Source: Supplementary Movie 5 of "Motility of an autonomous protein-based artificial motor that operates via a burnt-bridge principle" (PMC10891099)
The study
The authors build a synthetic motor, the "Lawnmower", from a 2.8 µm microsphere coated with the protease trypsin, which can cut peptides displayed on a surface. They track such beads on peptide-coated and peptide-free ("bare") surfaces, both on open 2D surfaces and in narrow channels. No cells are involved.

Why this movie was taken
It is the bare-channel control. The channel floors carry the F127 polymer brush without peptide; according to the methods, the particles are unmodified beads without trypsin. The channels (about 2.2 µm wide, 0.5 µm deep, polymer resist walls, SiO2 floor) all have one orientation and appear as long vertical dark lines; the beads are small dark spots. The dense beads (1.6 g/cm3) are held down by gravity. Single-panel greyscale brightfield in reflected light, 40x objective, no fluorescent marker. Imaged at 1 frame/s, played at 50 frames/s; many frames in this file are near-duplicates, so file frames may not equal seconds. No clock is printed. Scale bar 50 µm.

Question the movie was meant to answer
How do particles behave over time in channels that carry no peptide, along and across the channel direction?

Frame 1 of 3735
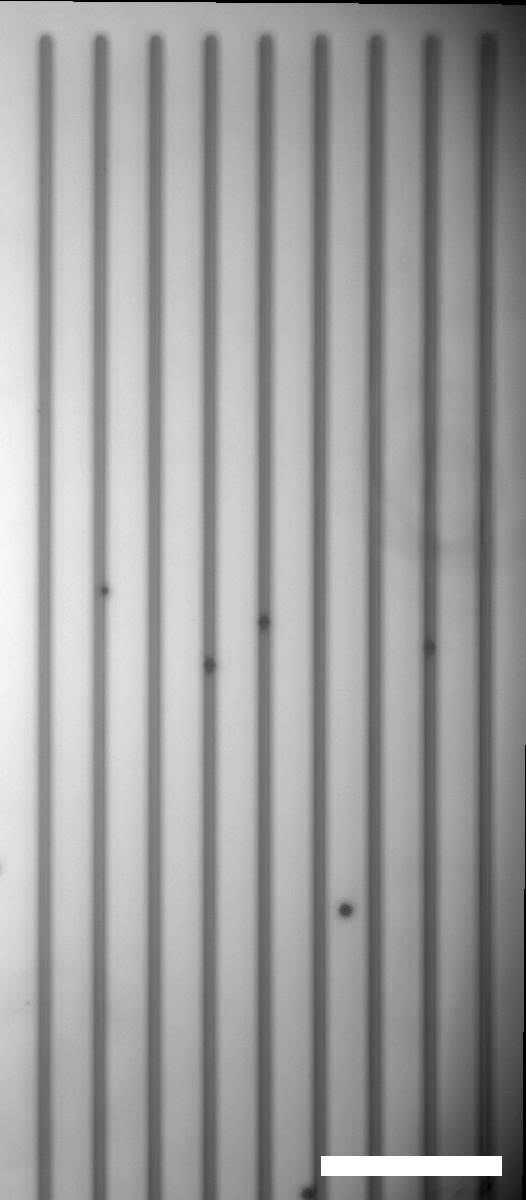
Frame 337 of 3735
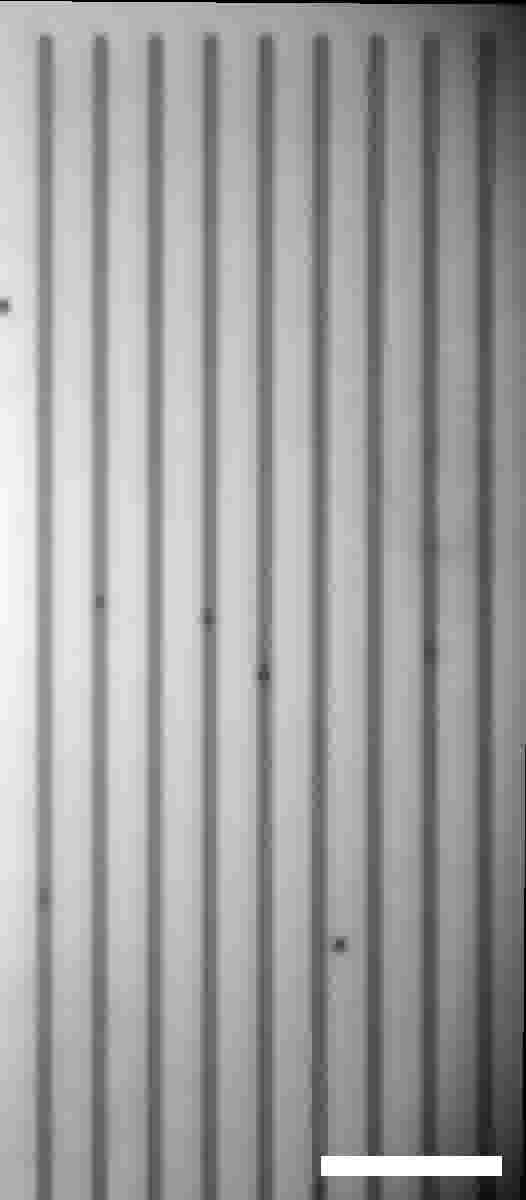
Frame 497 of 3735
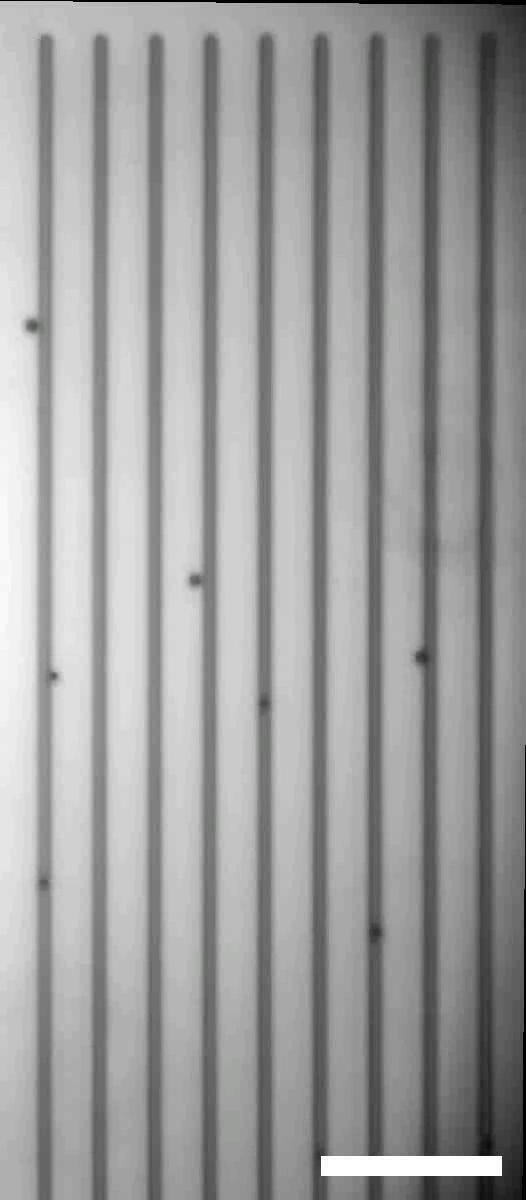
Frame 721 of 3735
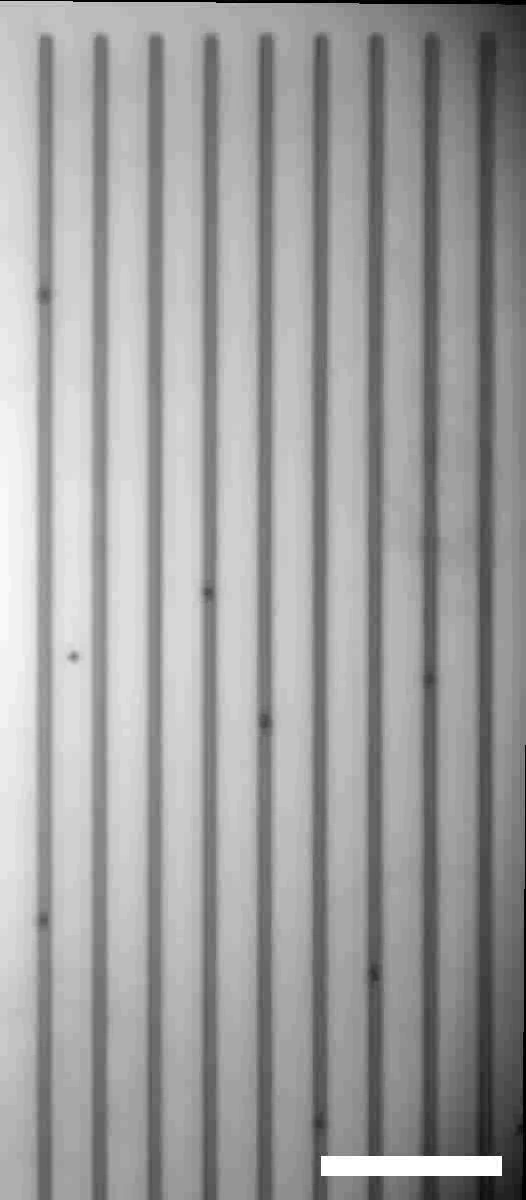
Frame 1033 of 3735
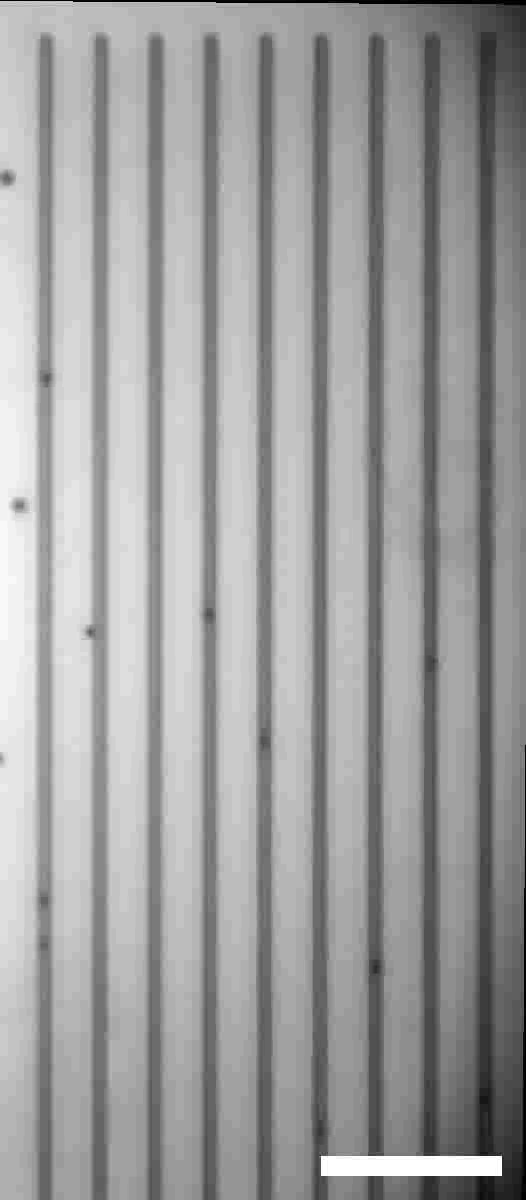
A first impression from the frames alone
A bare bead stays near one place for over half the movie, then leaves in a run. Seen: in about 25 sampled frames from 1 to 2131 this bead stays within a stretch of about 12 µm, although it jitters and repeatedly visits its rim. It then runs about 25 µm away from the channel ends by frame 2393, stays within about 9 µm until about 2983, and moves on again. Inference: with the summary's diffusion coefficient (0.13 µm² per file frame), a free bead should cover roughly 35–40 µm in 2100 frames. A range of 12 µm is very unlikely, and still unlikely at the half-size coefficient I estimate from this bead's own steps. This weakens the summary's statement that no bead shows a lasting stop. A mean squared displacement pooled over all beads could hide such dwell-and-run motion. The cause could be a defect or narrowing in the channel, a patch of poor F127 coverage or weak reversible sticking. It matters because stops on peptide are read as enzyme-substrate binding, so peptide-free dwells set the background.

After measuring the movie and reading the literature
Bead that seemed to linger never stopped moving
A control bead that appeared to stay in one place for half the movie kept diffusing at its normal rate, so its lingering is most simply a chance stretch of random wandering, although a very shallow trap cannot be ruled out.

The tests that would settle this, full-rate tracking and imaging of the channel floor, cannot be run here. What follows rests on every seventh frame, one bead of interest and seven comparison tracks.

The question matters because stops on peptide are read as enzyme holding substrate. If plain beads stop in peptide-free channels, that reading weakens.

The lingering is visible. The full-sized bead in channel 8 wanders around one site for frames 1-2131, moves about 26 µm by frame 2393, and wanders around a second site until about 2983. Two of the first reader's numbers fail. The first range is 18.3 µm; 12 µm is what the same track gives when thinned to 22 frames. Diffusion is not halved: 0.123 µm² per file frame in the dwell against 0.126 overall.

It never stopped at the resolution tested. Its slowest ten-step block is typical of a free walk, and 98.8% of inserted ten-sample stops would have been caught. In Movie 3 the one motor tracked on peptide shows a real stop: its diffusion coefficient falls at least fifty-fold and its range is 0.49 µm over 100 kept frames, against at least 9.95 µm for this bead.

What remains is a narrow range with normal steps, and here the evidence is mixed. Against chance: treated as fixed in advance, the dwell's spread and restoring slope have p=0.0016 and 0.0004. With only the length fixed, they remain unusual over the four tracks long enough (0.023, 0.017), while range is not (0.22). For chance: that length was chosen because it ends at the run. When both length and position are free, p is 0.060 for this bead and 0.39 over eight beads. None of the seven others is confined. The run is unexceptional in size (p=0.115) and persistence (p=0.38). Neighbours did not share it, though one of four showed a 37-step correlation of 0.45. The channel looks uniform at the site, and rim visits did not slow the bead.

I conclude that chance is most likely, about 80%. A trap a few micrometres wide is the main rival, about 14%; simulated traps resemble this track. Its cause is untested.

The paper plots bare traces with similar plateaus (Fig. 2D), colours tracks at this bead's position (Supplementary Fig. 15B) and calls bare dynamics time-invariant. Its peptide stops are flat lines (Supplementary Fig. 12), a different behaviour. That free walks mimic confinement is already stated in the tracking literature.

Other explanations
Soft trap (SD about 3 µm; shallow floor dip or weak potential), about 14%. For: simulated traps give median range 15.1 µm and best per-length p about 0.0013, against 0.005 here. Against: not significant after full scan; channel width and darkness similar at the site (rows 620-700) and below, at optical resolution; a smaller bead wandered through rows about 640-712 without being pinned, but it stayed there about 28 kept frames and is not a matched test.
Reversible sticking, about 2%. Against: no stop found though 98.8% of injected ones would be. Movie 3's stop drops D from about 0.1 to 0.0001-0.002, range 0.49 µm over 100 kept frames; this bead's smallest 100-frame range is 9.95 µm (the movies are thinned 6 and 7 fold).
Flow, about 3%. For: 37-step correlation of 0.45 with one of 4 neighbours. Against: others -0.08, -0.27, 0.17; neighbours moved -3.2 to +3.6 µm while this bead moved +27.5.
Rim riding slows it, under 1%: D 0.141 on rim, 0.118 centre; rim fraction 0.37 in dwell, 0.42 later.
Drift or tracking artefact, under 1%.

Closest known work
PMC10891099 (opened, source): plots bare traces and calls them time-invariant and Gaussian; same data, no single-bead range test. PMC3337278 (opened), nearest for the reasoning: 'A random walk can temporarily mimic confinement'; same pitfall, 2D membrane tracks rather than beads in channels. PMC8394669 (opened): even free motion yields apparent trapping blocks, so p-values from simulated walks are needed. PMC9320997 (not opened): confinement detection. Left as new: only the numbers for this bead.

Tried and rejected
Half-size D, stops, rim riding, shared flow, visible narrowing, drift. My earlier family figure of 0.32 over 7 beads used guessed track lengths; with the 4 real tracks of at least 305 samples it is 0.22 for range. The multi-length slope and combined columns of a check had a sign error and are replaced by; its fixed-length results use separate code and stand. A check's scan gave 0.022, 0.020 and 0.029 combined; a check, with lengths up to 400 and range added, gave 0.044, 0.045 and 0.060. In the run alone, lag-1 correlation is 0.30 and D_cve 0.291, which looked persistent, but the best window anywhere has p=0.38. Channel-1 tracks are incomplete: some merged, two overwritten, seeded duplicates dropped. Movie 2 loaded but not tracked; Movie 4 not usable in my kymograph.

